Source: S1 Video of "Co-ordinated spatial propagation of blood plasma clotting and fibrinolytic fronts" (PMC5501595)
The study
The authors film blood plasma in a thin layer to study how fibrin clots form and dissolve in space and time, with or without plasminogen activators (drugs that promote clot dissolution), and compare the films with a computer model.

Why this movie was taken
It is the ex vivo recording without plasminogen activator, made before thrombolytic therapy was started. The sample is human plasma, apparently from the one patient described (a 1.5-year-old boy with leukaemia and a catheter-associated vein thrombosis); the caption does not name the donor or the plasma preparation, probably platelet-free. Recalcified plasma sits in a cuvette. The rectangle at the top is an insert carrying immobilized tissue factor, the clotting activator. The image is light scattering at 625 nm, without fluorescent dye: fibrin clot appears white or light, liquid plasma black or dark grey. Single panel. 30 min recorded, played 150 times faster; 121 frames, so about 15 s apart (inferred). No clock or scale bar is visible in the frames supplied.

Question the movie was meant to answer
Without a plasminogen activator, does the light-scattering signal in this plasma change over 30 min, and if so where, when and how?

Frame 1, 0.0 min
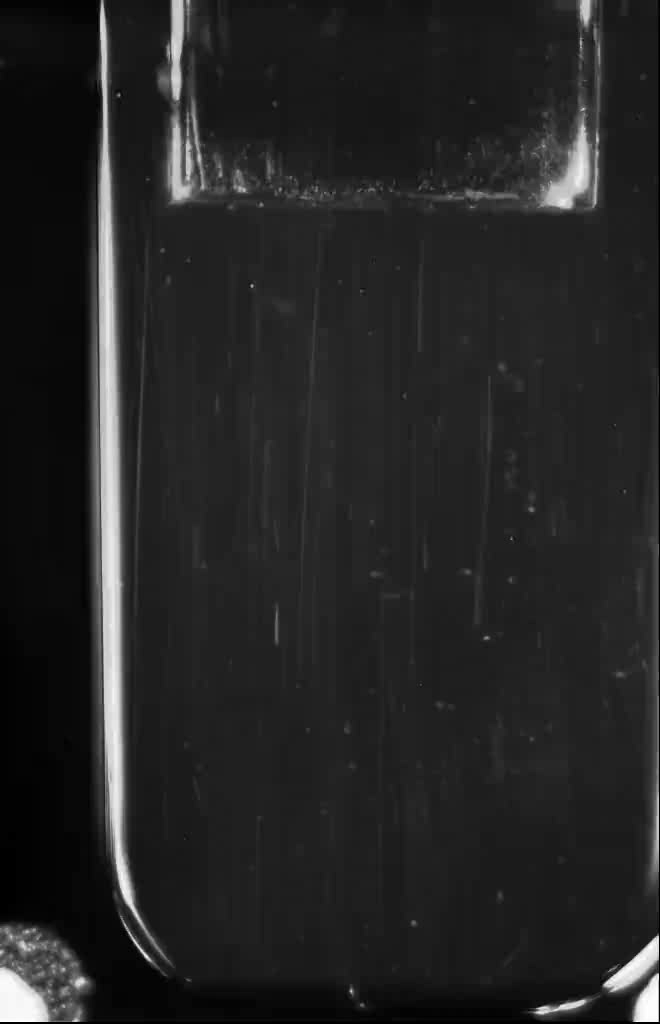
The plasma is a cell-poor fluid carrying fibrinogen, the clotting zymogens, their inhibitors and plasminogen. Coagulation in it is poised to start at the insert, whose immobilized tissue factor stands in for a damaged vessel wall. With calcium restored, tissue factor should bind factor VIIa and activate factors X and IX, yielding a little thrombin. In other plasma studies, thrombin then sustains its own production away from the surface through factors XI, VIII and V, while antithrombin and TFPI restrain it; protein C probably adds little here, because its activation by thrombin needs thrombomodulin [PMC5353707], which the vessel lining normally supplies. Thrombin cleaves fibrinogen to fibrin, whose fibres scatter light far more than the dissolved protein, so the signal reports polymer, not thrombin itself.

The experiment asks where and when fibrin forms, whether it stays tied to the activator or also arises spontaneously in the bulk, and whether it persists with no plasminogen activator added; lysis would then depend on whatever activator the plasma already contains.

At present the plasma is still liquid: it is uniformly dark right up to the insert's lower edge, with no fibrin layer there and no distant clots. The glare at the insert's corner and edges, already there at the start, is probably reflection rather than fibrin.

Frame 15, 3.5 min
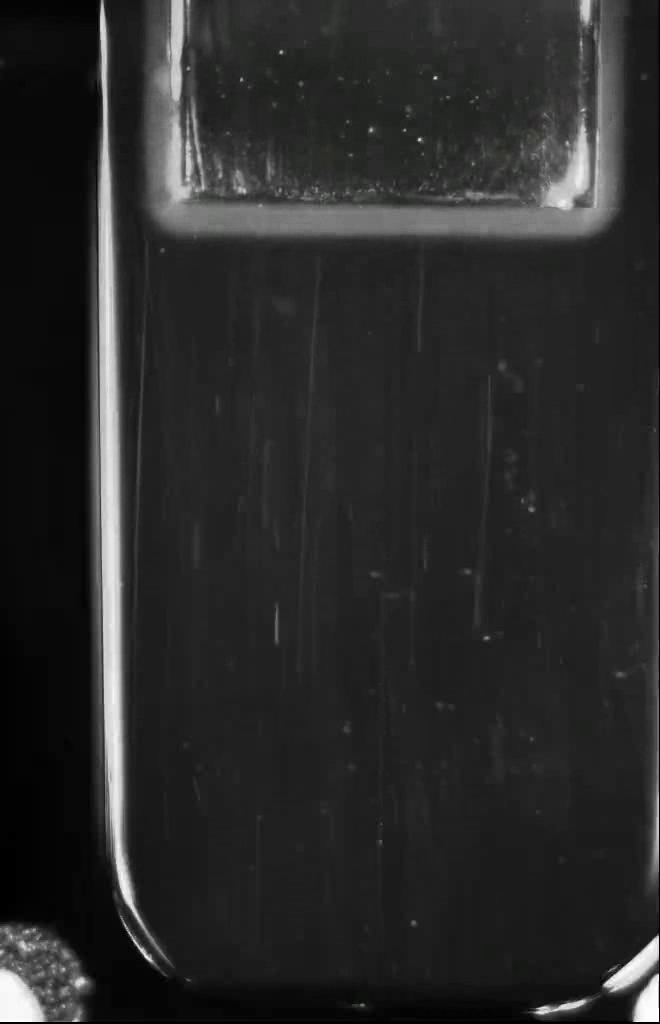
The plasma has begun to clot at the activator. A faint fibrin line lies along the insert's lower edge by about 0.5 min, is a clear layer by 1.2 min, and then thickens and brightens into a continuous rim by 3.5 min. Tissue factor has probably generated enough thrombin there, via factor Xa, for fibrin to polymerize; the rising scatter behind the front suggests that fibres keep assembling or thickening after they first appear.

The rim also wraps the corners and runs up both flanks, where fibrin becomes visible by about 1 min, so the activating surface is evidently not just the insert's end.

The front advances outward, somewhat more slowly after about 2 min. Its fairly even outline fits active factors spreading by diffusion while inhibitors limit them, but at this short range the film cannot separate that from self-sustaining thrombin production. The bulk plasma stays dark: no spontaneous clots yet, and no visible lysis.

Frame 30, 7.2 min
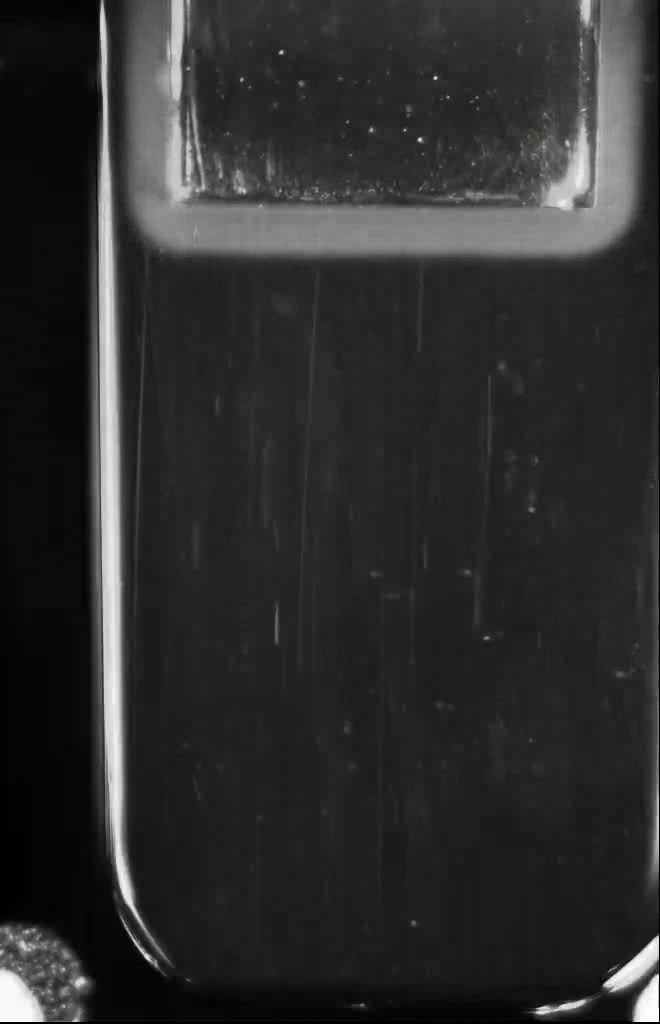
The clot keeps growing outward from the activator as thrombin activity reaches fresh plasma and converts its fibrinogen. Between 3.5 and 7.2 min the fibrin rim below the insert thickens by roughly two-thirds, at about two-thirds of the pace of the first minutes and still slowing gradually. Along the flanks it now nears the cuvette walls.

This slowing fits a shift from thrombin made with factor Xa and IXa near the tissue factor to spread limited by diffusion and inhibitors. The rim has grown slightly more than diffusion from a constant source would give, which leaves room for factor XI, VIII and V feedback renewing thrombin at the front, but over so short a span the two cannot be told apart.

Fibrin behind the front also scatters more light, so fibres there are probably still gaining mass or thickening. No part of the rim dims or recedes, so any plasmin present is not visibly outpacing fibrin formation. The bulk plasma remains liquid, without spontaneous clots, so clotting is still tied to the activator.

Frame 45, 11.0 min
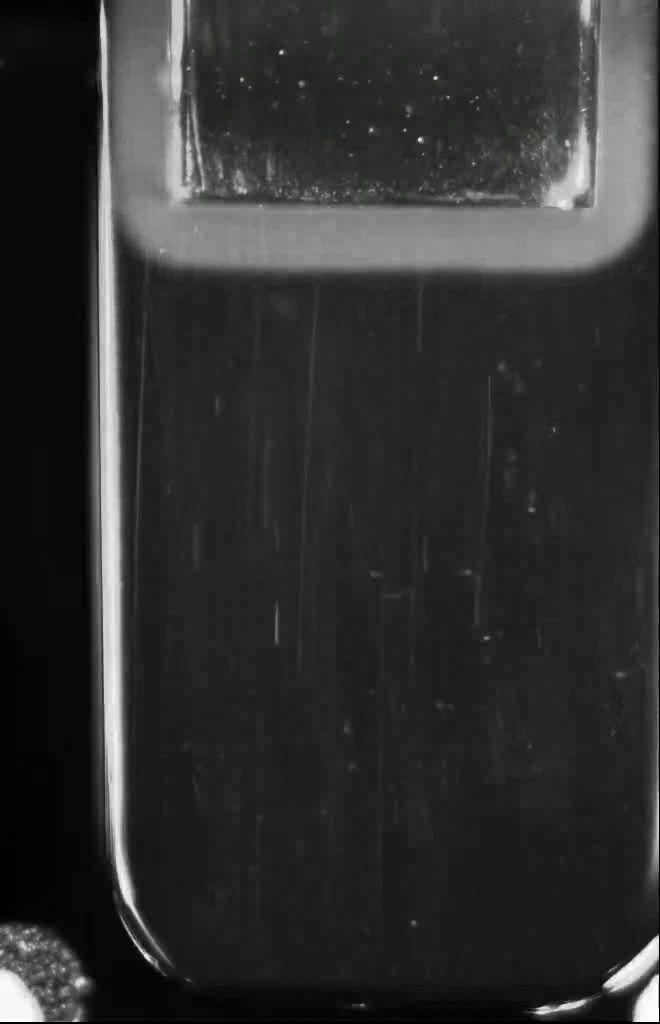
The clot front is still converting fresh fibrinogen, but it is losing speed, so thrombin probably reaches its edge more slowly as the tissue factor falls farther behind. The fibrin layer below the insert thickens by about 30% between 7.2 and 11.0 min, at a pace about a fifth lower than in the previous interval. Diffusion of a fixed-strength signal from the surface would give about 24%, so the front runs only slightly ahead of simple spread. Some renewal of thrombin near the front through factors XI, VIII and V would explain that excess, but the difference is modest and the film does not show thrombin directly.

Along the flanks, fibrin has reached or nearly reached the cuvette walls, leaving little liquid plasma to clot there. The older fibrin is slightly brighter, so its fibres are probably still gaining mass, though more slowly than before. It shows no dimming or retreat near the activator, so there is still no visible lysis. The distant plasma remains liquid, without spontaneous clots.

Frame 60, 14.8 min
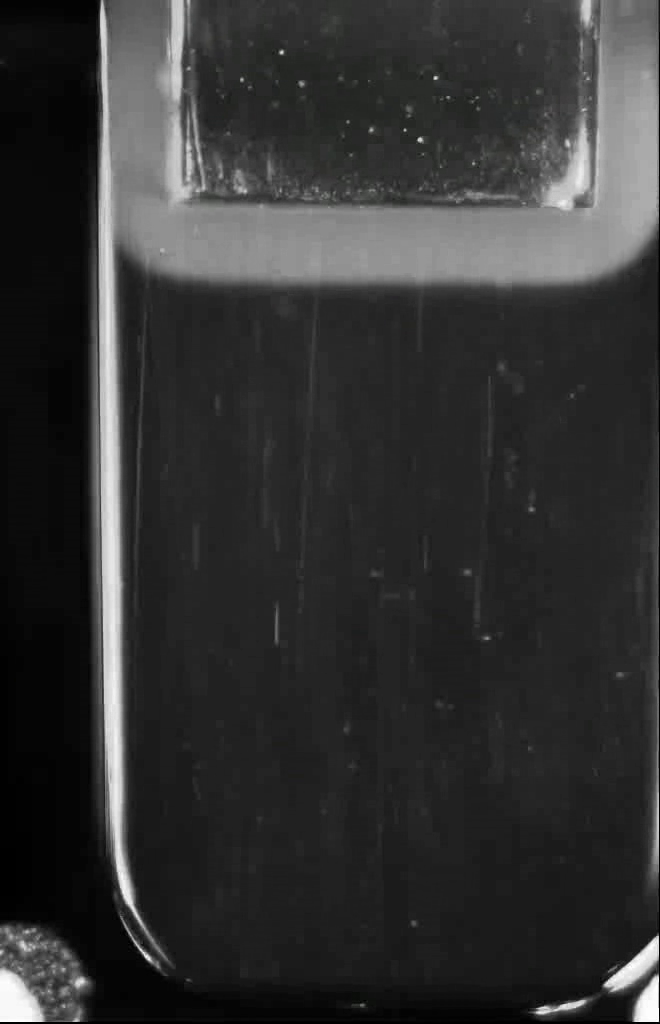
The clot is still growing outward, but the front has slowed further, so thrombin at its edge is probably converting fibrinogen less quickly than before. Below the insert the fibrin layer thickens by only about 20% between 11.0 and 14.8 min, a smaller gain than in the previous interval, and it does so gradually, without a pause.

Spread by diffusion from a constant source would give about 16%, so the front again runs slightly ahead of it. Factor XI, VIII and V feedback may contribute, with antithrombin curbing it, but the front's speed alone cannot settle this. Suspended specks drift through the liquid in opposite directions faster than the front moves; if they lie inside the plasma, slow circulation also carries factors, and pure diffusion is only a rough yardstick.

Fibrin near the activator scatters at most slightly more light, so its fibres may be close to full mass. The clot's edge does not retreat and no clear lysis zone opens, so any endogenous plasmin is not visibly removing fibrin. The distant plasma stays liquid, with no growing spontaneous clots.

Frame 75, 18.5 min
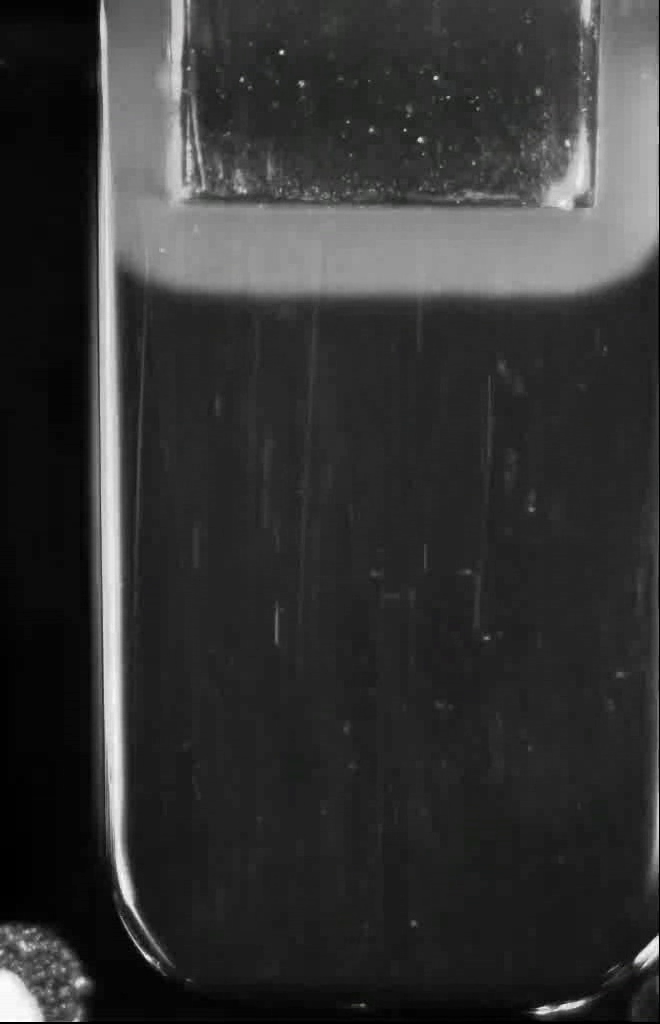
The clot is still advancing, so active thrombin must still be reaching liquid plasma at its edge despite antithrombin. Fibrin below the insert thickens by roughly 15% between 14.8 and 18.5 min, gradually and at a pace about a tenth lower than in the previous interval, so the slowing continues but is becoming milder. The gain is slightly more than diffusion alone from a constant source would give, which leaves room for some thrombin renewal near the front through factors XI, VIII and V; the difference is too small to settle it.

The boundary between clot and liquid is still narrow beside the clot's thickness, but it has become about half as wide again as it was at 3.5 min. A slower front whose thrombin rises more gradually at each point would do this, because fibrinogen there is converted over a longer time. Behind it, the older fibrin brightens only slightly, so its fibres have probably gained most of their mass.

The clot neither dims nor pulls back, so any endogenous plasmin is still not visibly dissolving it. The distant plasma remains liquid, with no growing spontaneous clots.

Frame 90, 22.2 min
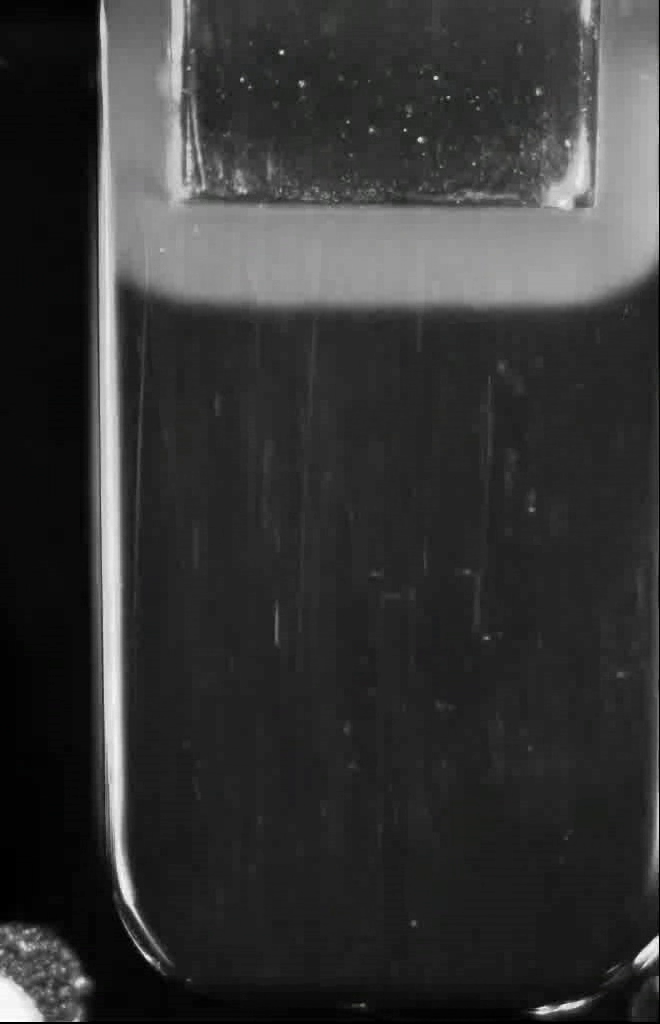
The clot is still growing, and thrombin at its edge keeps converting fresh fibrinogen. Fibrin below the insert thickens by about an eighth between 18.5 and 22.2 min, steadily and at a pace slightly below that of the previous interval, so the front's slowing has nearly levelled off. Thrombin production therefore still roughly keeps up with antithrombin and the other inhibitors. Diffusion from a constant source would give only slightly less, so some renewal of thrombin near the front remains possible but unproven.

The front curves back toward the cuvette walls around the insert's corners, so the clot's edge stays at a roughly similar distance from the nearest activating surface. Fibrin does not creep ahead along the walls, which argues against contact activation of factor XII there adding much thrombin.

The older fibrin's scatter hardly changes, so its fibres are probably near full mass. No part of the clot thins or retreats, so endogenous plasmin still causes no visible lysis, and the distant plasma remains liquid.

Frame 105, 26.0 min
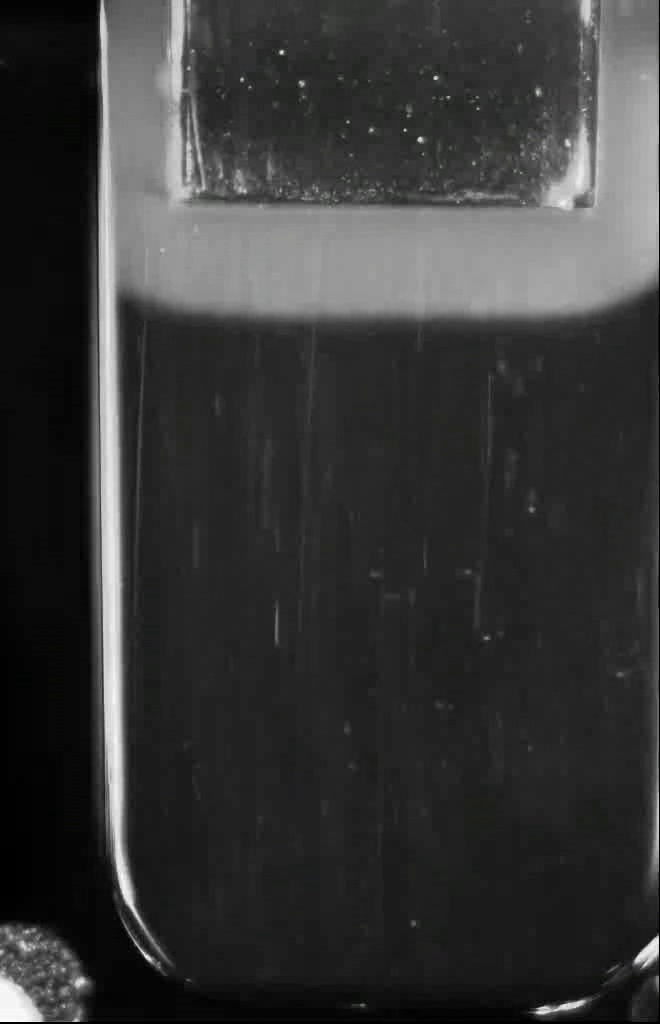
The clot is still spreading from the activator, with active thrombin continuing to reach liquid fibrinogen at its edge. Fibrin below the insert thickens by about a tenth between 22.2 and 26.0 min, steadily and at close to the previous pace. Thrombin supply has therefore not been shut off by antithrombin or the other plasma inhibitors, but a gain this small is near what diffusion alone would give, so the film still cannot show how much thrombin is renewed at the front.

The edge near the cuvette walls advances at least as far as the centre, making the front slightly flatter. An edge spreading at equal distance around the insert's corners would do this, so it need not mean that the walls themselves trigger clotting.

Established fibrin keeps nearly the same scatter and no part thins or retreats: after almost half an hour, endogenous plasmin still causes no visible lysis. The distant plasma remains liquid, without growing spontaneous clots.

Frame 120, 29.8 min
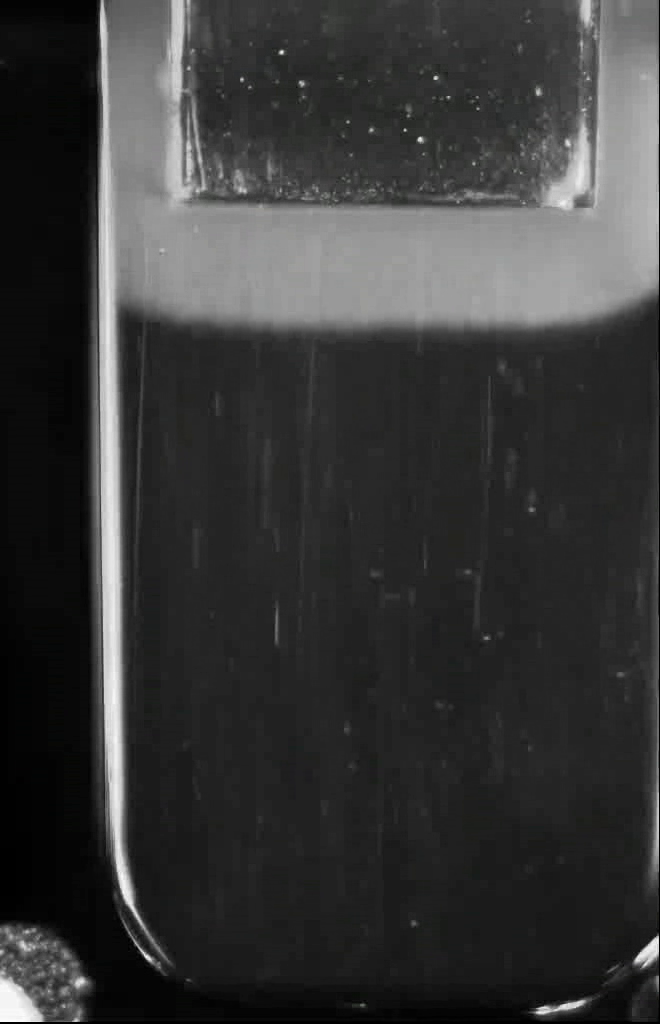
The clot is still growing when the recording ends, so clotting factors near its edge still supply active thrombin. Fibrin below the insert thickens by about another tenth between 26.0 and 29.8 min, gradually and at the same pace as before: the front has stopped slowing measurably.

Taken together, the intervals favour thrombin renewal more than any one alone: since 7.2 min the layer has grown roughly 2.4-fold, whereas diffusion from a constant source would give about twofold, and inhibitors should reduce that further. In this type of assay, growth away from tissue factor is known to depend mainly on thrombin activating factor XI, with far-diffusing factor IXa [PMC12758956]. That feedback, with factors VIII and V, therefore probably helps sustain the front, although a source that strengthens with time, or slow circulation of the plasma, could look similar.

Without added plasminogen activator, then, this plasma forms fibrin at the tissue factor within a minute and extends it outward for half an hour. Established fibrin neither dims nor retreats, so endogenous plasmin causes no visible lysis, though slow lysis beyond 30 min is untested. The distant plasma stays liquid, without growing spontaneous clots, so clotting here remains connected to the activator.

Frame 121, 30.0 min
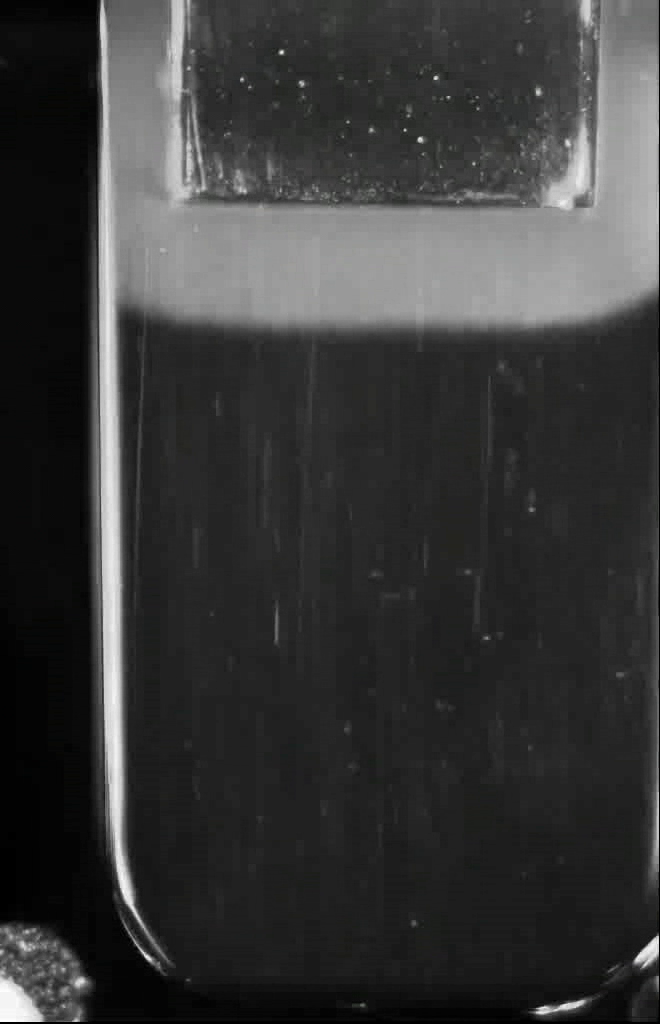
The clot does not visibly change in these last 15 seconds: its edge, its scatter and the liquid plasma beyond it all look as they did at 29.8 min. That is no sign that clotting has stopped. At the recent pace of about a tenth more fibrin thickness in nearly four minutes, the front would advance by less than one per cent here, too little to detect, so thrombin is probably still converting fibrinogen at the edge.

The film therefore ends with fibrin growing or just grown, joined to the activator, and with no visible lysis or separate clots in the bulk. Because scatter reports only net fibrin, slow plasmin cleavage that leaves the fibres largely intact would go unseen. The plasma may lack enough endogenous activator, or its inhibitors, PAI-1 and α2-antiplasmin, may hold lysis back; this recording cannot tell these apart.

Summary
Plasma stays liquid until thrombin cleaves its fibrinogen and fibrin polymerizes. Tissue factor on the insert probably provides the first thrombin, through factors VIIa and Xa. The film shows only the fibrin. At 0 min the plasma is liquid. Fibrin appears along the activator by about 0.5 min and forms a continuous rim by 3.5 min, also covering the insert's flanks. The clot then advances ever more slowly, at about half its initial pace by 11 min, when it has reached or nearly reached the side walls. It slows to about a third of that initial pace by roughly 23 min and then holds steady to the end. Between 7.2 and 30.0 min the layer below the insert grows about 2.4-fold. Diffusion from a constant source would give about twofold, so feedback through factors XI, VIII and V probably renews thrombin, while antithrombin and other inhibitors restrain it. Established fibrin brightens early, then gains scatter only slowly. No fibrin visibly dissolves, and distant plasma stays liquid.

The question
Yes, the signal changes: fibrin scatter appears within the first minute at the insert's lower edge and flanks, then spreads outward as one continuous layer until recording ends. The 0.0, 7.2, 18.5, 26.0 and 30.0 min frames show this. No part of the clot dims, retreats or opens into a lysis zone, and no separate clot grows in the bulk. The companion film made after tissue plasminogen activator was given shows what lysis looks like in this assay: fibrin next to the insert begins to dim after about 13 min and a dark zone then opens behind the front. The movie answers clearly for where, when and how visible fibrin forms in this sample over 30 min. It answers only partly for mechanism: thrombin and plasmin are not seen, slow or late lysis is untested, and this is a single recording.

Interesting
1. The clot front slows less and less and keeps an even pace after about 23 min, without stalling. This could mean thrombin renewal through factor XI; moderate confidence, since a strengthening source or slow circulation of the plasma could look similar. Test by blocking factor XIa and imaging a fluorogenic thrombin substrate alongside scatter.

2. No spontaneous clots appear, although the plasma apparently comes from a child with leukaemia and catheter thrombosis. In the same type of assay, spontaneous clots formed in 2 of 5 acute leukaemia plasmas but only 1 of 35 healthy ones [PMC3909194]. Circulating procoagulant vesicles or active factors may be few, the thrombosis may have been local, or preparation or anticoagulant treatment may have removed or masked them. The absence is clear; the cause is a guess. Test unfiltered and filtered plasma, with and without heparin neutralization, and extend recording.

3. Established fibrin comes close to a scatter plateau while its edge advances: after 11 min it gains only about a tenth more. This suggests that most fibre assembly finishes soon after cleavage and that lysis is negligible. I am fairly sure of the near-plateau, less of its meaning, because scatter misses partial cleavage and stray light from the enlarging clot may add to the late rise. Measure D-dimer, PAI-1 and plasmin activity, and add graded plasminogen activator.

